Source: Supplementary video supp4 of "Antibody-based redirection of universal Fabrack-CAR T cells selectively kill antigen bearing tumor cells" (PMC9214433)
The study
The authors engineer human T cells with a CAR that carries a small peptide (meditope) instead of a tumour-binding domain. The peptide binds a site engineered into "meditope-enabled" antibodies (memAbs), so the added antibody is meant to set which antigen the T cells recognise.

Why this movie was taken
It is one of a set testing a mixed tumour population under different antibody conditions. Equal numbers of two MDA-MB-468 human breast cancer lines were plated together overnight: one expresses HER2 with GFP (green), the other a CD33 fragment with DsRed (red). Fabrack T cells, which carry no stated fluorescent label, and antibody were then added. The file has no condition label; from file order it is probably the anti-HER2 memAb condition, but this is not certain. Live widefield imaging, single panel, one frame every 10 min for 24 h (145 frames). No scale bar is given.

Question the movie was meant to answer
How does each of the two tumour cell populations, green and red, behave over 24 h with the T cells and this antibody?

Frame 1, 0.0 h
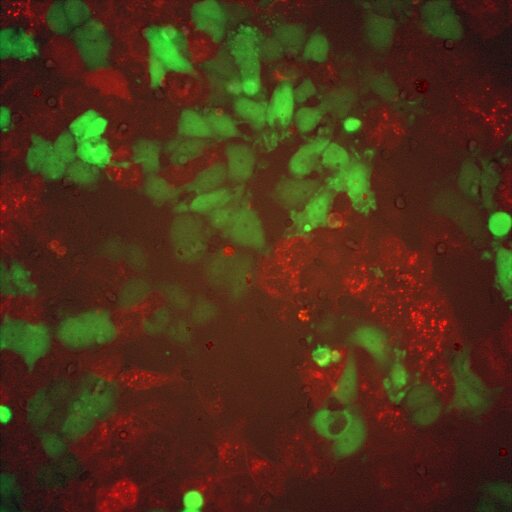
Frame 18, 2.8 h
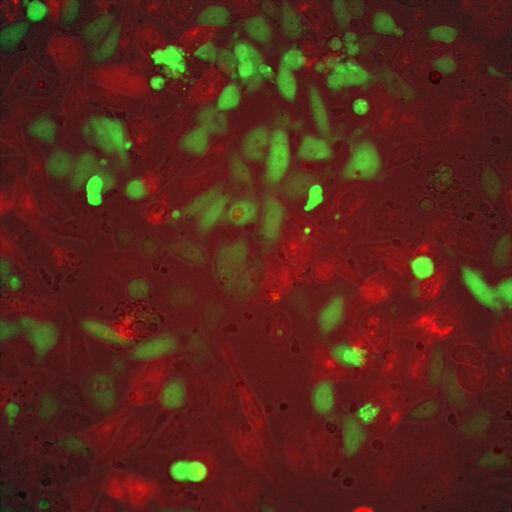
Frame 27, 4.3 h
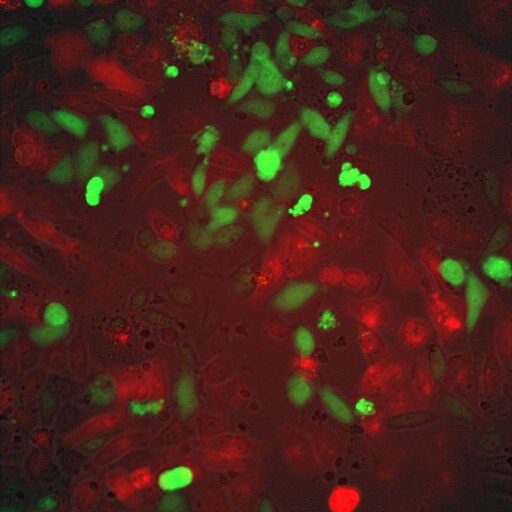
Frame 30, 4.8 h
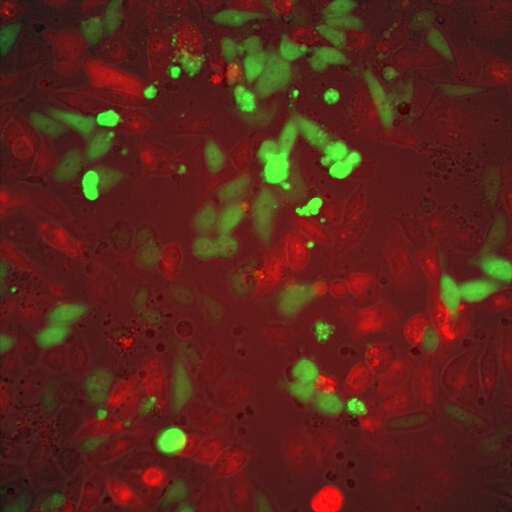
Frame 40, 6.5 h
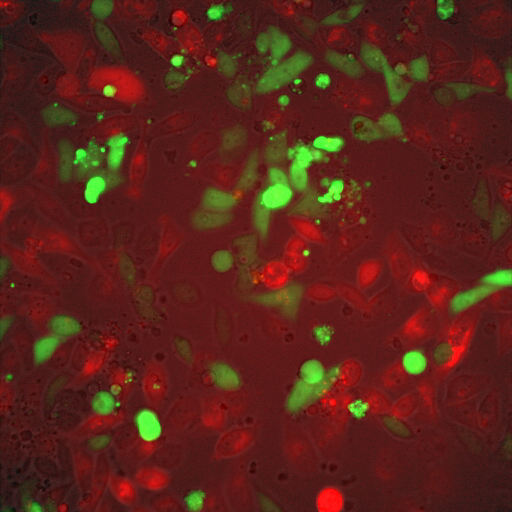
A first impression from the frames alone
A small DsRed-bearing body stays with HER2 cells for most of 24 h and appears to enter and leave one of them. Seen: an orange-red granular body sits at the edge of a dim HER2 cell at 0-1.3 h, lies inside the GFP outline of a HER2 cell at about 2.0-3.3 h with a rim around it, and is outside by 4.0 h. What looks like the same body touches other HER2 cells to 10.2 h, becomes darker red by 10.8 h, and at 19.8-24 h sits between two HER2 spheres that become crescent-like around it. Several touched HER2 cells stay smooth for hours. Inference: it could be a CD33 fragment, a transient cell-in-cell event, or an unlabelled T cell that acquired DsRed membrane or debris (trogocytosis is established for T cells). A motile DsRed-marked T cell would be the only individually trackable effector here, and its long contacts without death would point to non-lethal engagement. Continuity of identity is inferred between sampled frames.

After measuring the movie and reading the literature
Red granular body outlasts a cell around it
In one example, a small, dark, red granule-filled body stays among the targeted green cancer cells for 24 hours and lies within one cell's outline for about 1.5 hours until that cell appears to fall apart; it behaves more like dead-cell debris than a hunting T cell, but what it is and whether it was truly inside were not testable.

First, the limits: this is one body in one movie. Whether it was inside a cell, what it was, and what killed its host could not be tested in single-plane images, and the one test of host lysis that could be run, summed local green, did not support it.

The movie resembles the anti-HER2 row of Figure 5C. Within the green cluster a dark, red, granular body about 12 pixels wide is visible from first frame to last. Both trackers failed over short stretches, but at different frames, and the body can be followed by eye across their union (with 5 and 6). The crowded frames 88-95 are the weakest link. The first reader's guess of continuity is probably right.

From frame 12 to 21 the body sits within the outline of one HER2 cell and moves with it; the green ring is complete in frames 13-20. Green over the body falls by only about a quarter, and the body darkens every channel, so a particle above or below the cell could look the same.

The first reader said it then left. At frame 22 the host becomes ragged with a green bleb close by; at frame 23 a faint ghost remains beside a nearly unmoved body. Breakdown of the host is the likelier reading, but local green stayed at 282, 280 and 289, so a host that slid beneath a neighbour is a serious rival. The body then touches several smooth HER2 cells, and in the last hour one rounded cell becomes a crescent overlapping it. The change from orange to red mostly tracks whether green signal overlies it, though its red excess also declines slowly.

A hunting T cell is unlikely. The median shift is about two pixels per ten minutes and the net shift 48 pixels in a day, though it moved about 36 pixels over four frames while at a HER2 cell's edge. It is dark, granular and red from the start. DsRed is separated from the CD33 fragment by T2A, so nibbling membrane should not readily transfer it. A dead T cell remains possible because the size fits. A dead red tumour cell or inert coloured debris, as in the supp3 clump, fits as well.

The sequence was not seen in 0 of 4 other movies' sampled frames beyond separate ingredients. The nearest paper opened, PMC9016064, films outer tumour cells dying round internal NK cells; uptake of leukocytes and dead cells by cancer lines is also known (abstracts). The source paper plots only red and green area. What remains is a long-lived curiosity of a known kind, and poor evidence for non-lethal T-cell engagement.

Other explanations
1. Body on or under the HER2 cell, never internal (about 40%; compatible with any identity). For: GFP dips by only about a quarter. Against: complete ring in 8 frames, rim, joint movement.
2. Live T cell with acquired DsRed (about 8%). For: size; host seems to break down; one 36 px shift. Against: granular and dark from frame 1, mostly static; cytosolic DsRed.
3. Dead or dying T cell (about 20%, within the passive class). For: size; leukocyte engulfment by cancer lines is published. Against: strong red signal, while most dark round cells show none.
4. Host shifted beneath a neighbour (about 40%). For: total GFP conserved, right strip 73 to 93. Against: ragged outline, bleb, ghost.
5. More than one fragment (about 10%): crowded stretch at frames 88-95.
6. Non-cellular coloured or autofluorescent debris (within the passive class, not separable from a corpse): supp3 clump as precedent.

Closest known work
Nearest opened: PMC9016064 (passages): NK92MI cells inside liver tumour cells mostly kill the outer cell ('in-cell killing'; n = 117 cell-in-cell, n = 80 contact). Same: inner body and dying-looking outer tumour cell over 24 h. Differs: live labelled NK cells, many events. Left as new: only an unidentified, probably dead body in an anti-HER2 CAR-T co-culture, n = 1.
Not opened, abstract openings only: PMC8325834 (PBMC engulfment by cancer lines) and PMC9818278 (breast cancer lines perform non-professional phagocytosis); PMC9489212 (transient cell-in-cell, outer cells killed by T cells); PMC3824662 (killer cells die inside tumour cells).

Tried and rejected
Membrane trogocytosis as DsRed source: T2A construct argues against it. T-cell identity by speed: unlabelled cells could not be linked at 10 min, so no comparison. Lysis by GFP loss: measured, total did not fall. Colour change as change of state: mostly GFP overlay and the GFP drop at frames 26 and 28, with a slow red decline unexplained. Path-optimised tracker: jumped at about 88-95, statistics not used. Dark-and-red spot search: not specific, flagged ordinary red cells in all movies, including 60 in supp2 and 56 in supp3 controls against 18 in supp4. A first spot search gave no output.

